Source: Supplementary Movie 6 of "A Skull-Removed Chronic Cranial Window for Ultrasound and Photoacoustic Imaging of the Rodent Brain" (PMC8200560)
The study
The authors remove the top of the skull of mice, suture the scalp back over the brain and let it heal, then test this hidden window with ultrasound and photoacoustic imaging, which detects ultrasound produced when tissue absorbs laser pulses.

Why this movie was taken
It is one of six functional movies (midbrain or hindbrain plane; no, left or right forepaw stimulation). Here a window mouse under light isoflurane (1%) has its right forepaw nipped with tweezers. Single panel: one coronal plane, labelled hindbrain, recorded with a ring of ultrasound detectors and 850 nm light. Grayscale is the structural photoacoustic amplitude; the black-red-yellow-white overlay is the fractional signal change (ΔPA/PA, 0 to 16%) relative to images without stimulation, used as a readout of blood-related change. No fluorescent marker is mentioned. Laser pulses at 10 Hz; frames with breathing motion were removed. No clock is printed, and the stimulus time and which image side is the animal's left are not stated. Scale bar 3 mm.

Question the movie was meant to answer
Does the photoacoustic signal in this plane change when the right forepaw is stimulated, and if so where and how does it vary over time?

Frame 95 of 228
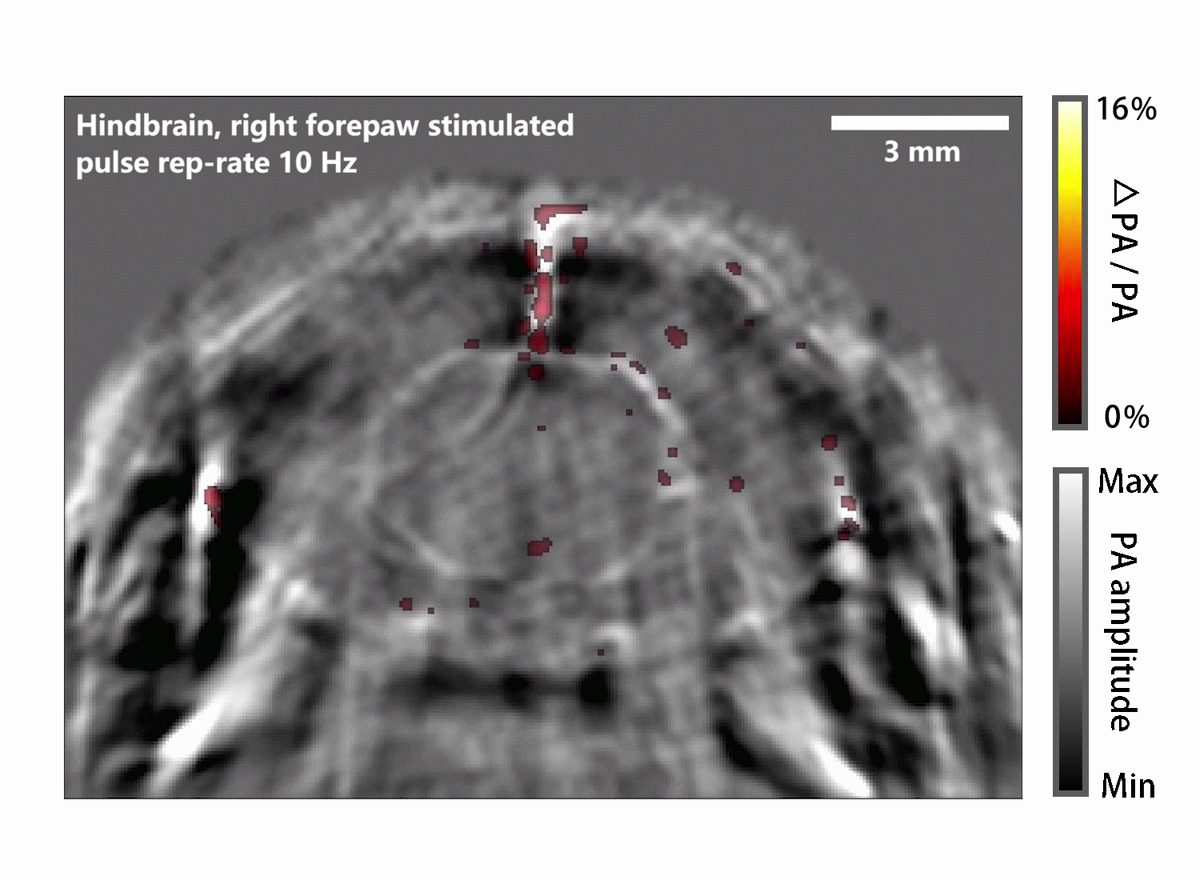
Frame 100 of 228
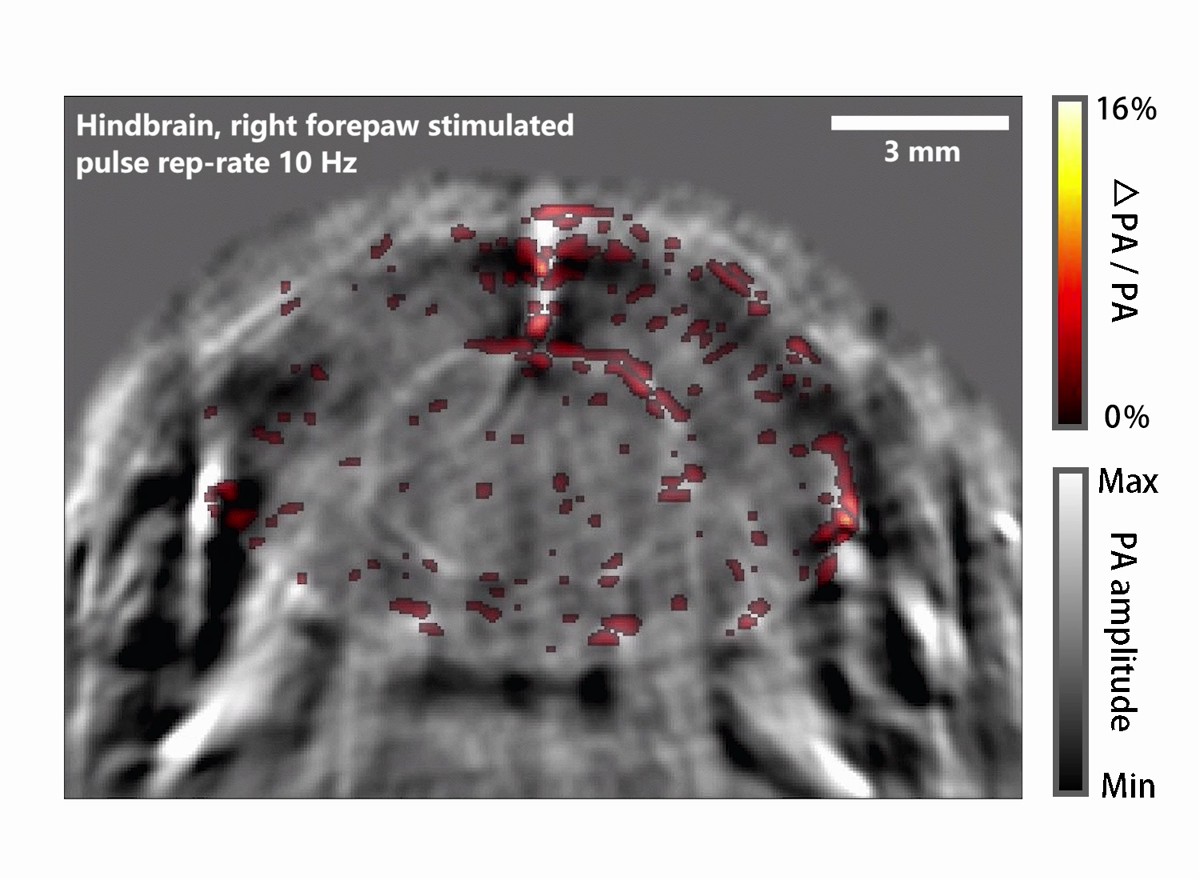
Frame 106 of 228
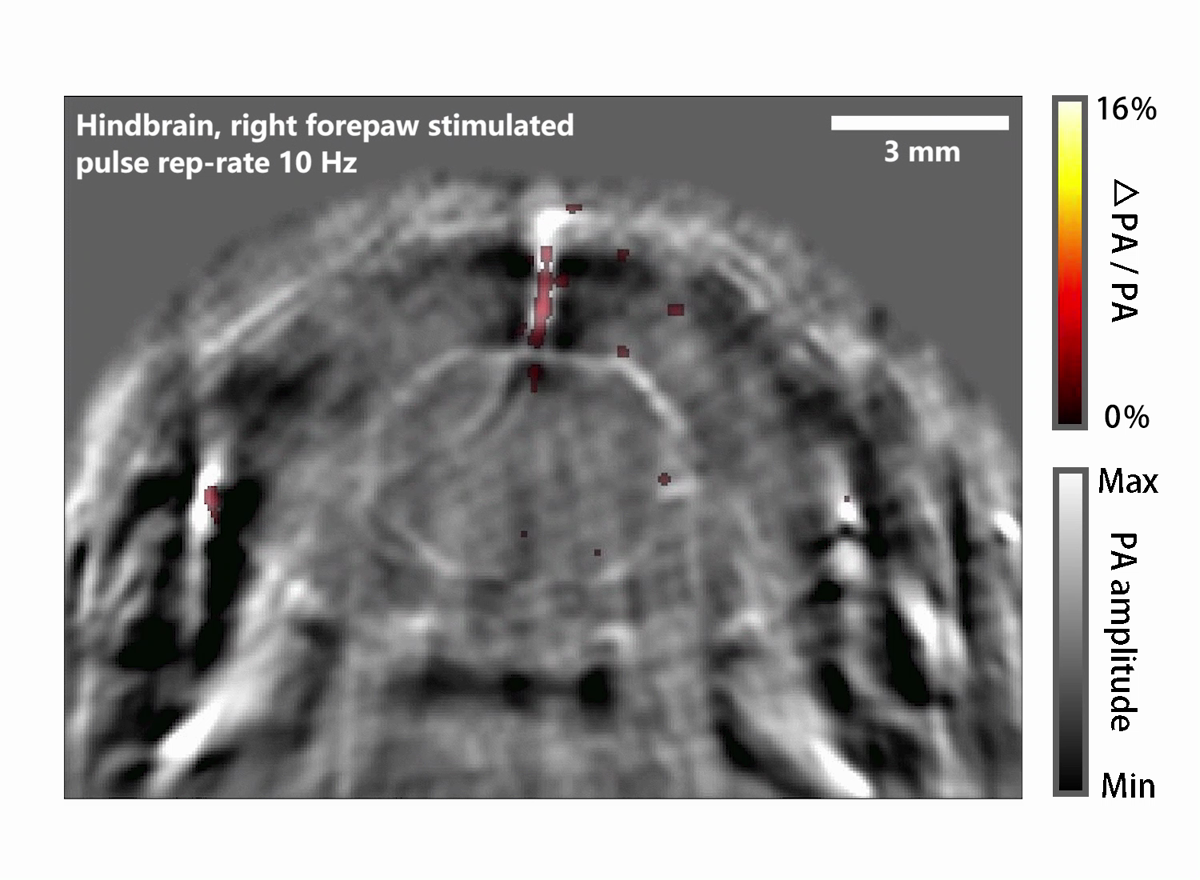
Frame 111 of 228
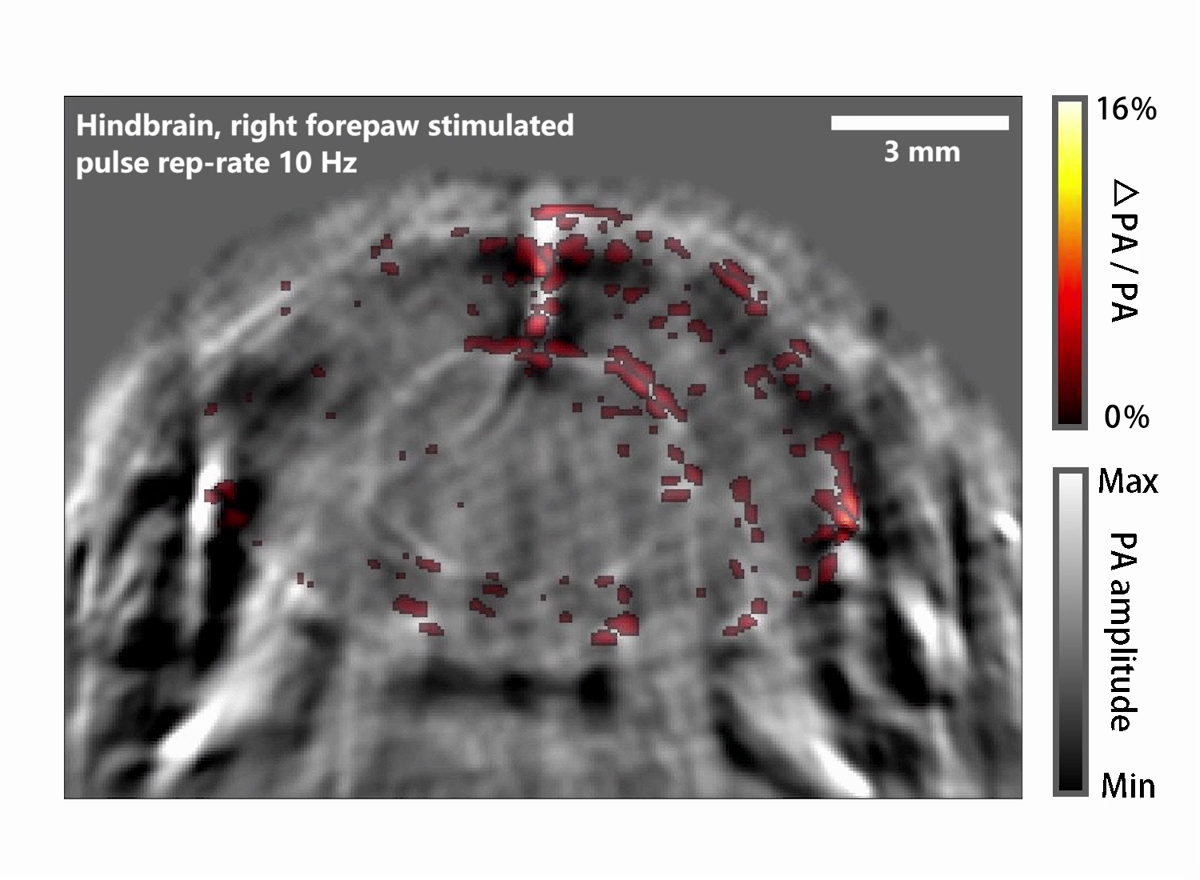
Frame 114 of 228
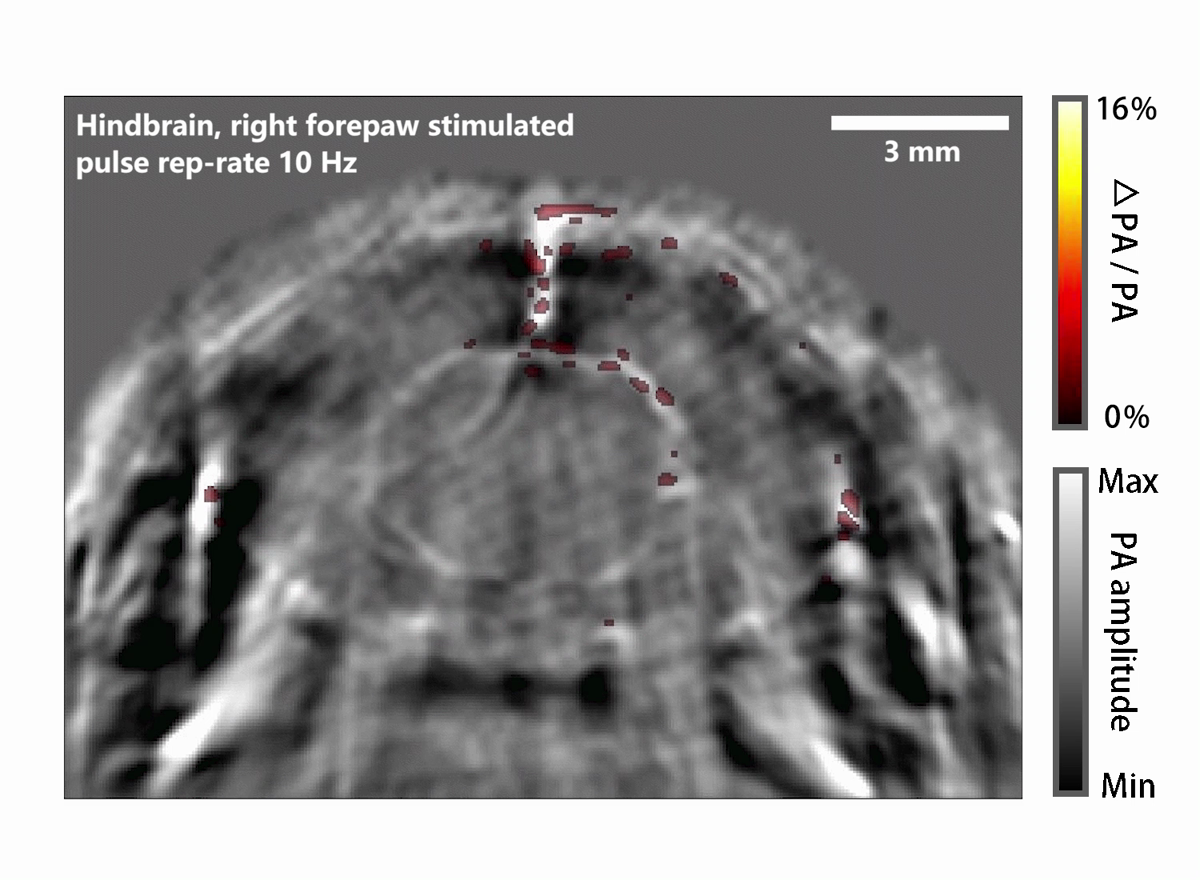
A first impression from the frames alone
Small dorsal tissue patches stay raised in mid-movie lulls, when the large vessels have gone quiet. Seen: at 95, 97, 110, 117 and 175 one or two compact patches lie in about the same dorsal tissue while the favoured lateral vessel is weak or silent; only smaller traces are there at 106 and 181. They are essentially absent in the lulls at 52, 84, 188, 207 and 219, although tiny nearby spots occur at 26, 46 and 67. The site also rises with the vessels at 62, 70, 92 and late at 227. Inference: reading the tissue in the troughs largely removes the shared fast driver, and what remains has a slow mid-movie course. That is what a small parenchymal haemodynamic response, or filling of one local vessel, could look like. The sites are few and their exact outlines vary, so confidence is low.

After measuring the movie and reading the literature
Dorsal brain spot and midline sinus brighten together
In one eight-second recording a small spot near the top of a mouse brain kept lighting up while the big side vessel was dim, more often mid-movie, but the brain's midline vein and other spots rose in the same period, so a separate local response is not shown.

What cannot be tested comes first. The nip is not timed, the grey image is static so movement cannot be measured, and the same-plane left-paw movie was unavailable. Everything rests on one recording from one mouse: 82 distinct images, about 8 s. Frames 95 and 97 are the same image.

The spot is real as a recurring overlay. Between inner outline and scalp on the favoured side, it is lit in 15 of 38 low-activity images, against 0 of 38 at its mirror place and 0 of 39 in the unstimulated movie of this plane, where overlay is sparse everywhere. It is commoner mid-movie: 9 of 12 lulls at frames 95-183 and 6 of 26 elsewhere. Choosing lulls by the lateral vessel alone gives 8 of 8 and 5 of 19. The excess holds across display and lull cut-offs. The window was picked after looking, however; allowing any window gives p=0.023, and circular shifting ranks it 4 of 38.

The description needs two corrections. The spot is also lit in lulls at 26, 43, 56, 81, 87 and 208. And the large vessels are not all quiet: with the spot lit, the midline sinus is 2.4 times stronger than in other lulls, while the right lateral vessel is dimmer.

So reading the tissue in lateral-vessel lulls does not isolate the tissue. The sinus, the spot beneath it and at least two right-sided specks are also higher mid-movie, and some scanned places show an equal or stronger excess. I favour a shared mid-movie rise of which the dorsal spot is a weak member (about 0.55).

Several measurements weaken this. Within the mid-movie period alone, or outside it, the sinus does not significantly predict the spot (rho 0.41, n=12; 0.22, n=26). The mid-movie excess survives adjustment for the sinus (p=0.015, assuming independent images). Four of 21 images have the spot lit with both vessels low. A local component therefore remains possible, but it would flicker between consecutive images and lacks any link to the nip. Residual movement or reconstruction error near vessel edges is a serious rival: overlay favours steep edges (rho 0.43).

The paper shows such specks in Fig. 8B and sums each cortex in Fig. 8D; it does not analyse this spot. Other photoacoustic studies find paw or hindlimb responses over several to twenty seconds, averaged over trials. What is left as new is small: one site with a slow, shared, unexplained timing.

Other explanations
1. Residual movement, reconstruction residue or laser drift crossing a display cut-off. For: outline changes, low colours; overlay occurrence follows image gradient (rho 0.43) not amplitude (-0.07); on at 81, off at 84, on at 87, consecutive distinct images. Against: fixed place, 0 of 38 at the mirror disc. Not testable for motion because the grey image is static. About 0.25.
2. Slow local tissue response. For: excess survives sinus adjustment (p=0.015), 8 of 8 lateral-low images inside the window, side the paper treats as contralateral, 0 of 39 without stimulation. Against: other sites and the sinus share the period; lit early (26, 43) and late (208); no stimulus time; about 8 s of record v 20-23 s to peak in PMC7283916. About 0.08.
3. Filling of one local vessel, perhaps draining to the sinus. For: compact, fixed. Against: distant spots share the period; no vessel identified. About 0.07.
4. Timing by chance, with a real recurring spot. For: post hoc window, circular rank 4 of 38. About 0.05.

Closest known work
Nearest opened: PMC8200560 (source): same data; shows specks and the summed cortical signal; what is left is only the fixed dorsal site and its shared timing with the sinus. PMC7283916 (opened): paw-evoked optoacoustic responses in mouse cortex under isoflurane, contralateral, peak at about 20-23 s, repeated trials, several wavelengths; same question, slower and averaged signal, no such spot in passages read. PMC9443457 (opened): ring-array photoacoustic tomography with hindlimb stimulation, onset about 6.2 s for total haemoglobin over eight cycles; again averaged. PMC11286379 (opened, no matching passage). PMC9404388 (abstract only).

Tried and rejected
My first reading, that the pattern is only an artefact of choosing lulls by the lateral vessel, was withdrawn: the mid-movie excess survives adjusting for the sinus and all cut-offs, and the sinus link is not significant within either period. Also rejected: counting 95 and 97 separately (same image); measuring motion from the static grey image; aligning with Fig. 8D (my half-brain trace does not clearly line up); a heartbeat reading of the weak 2.8 Hz peak (9% of power; removed images spoil timing); opening Video 5.

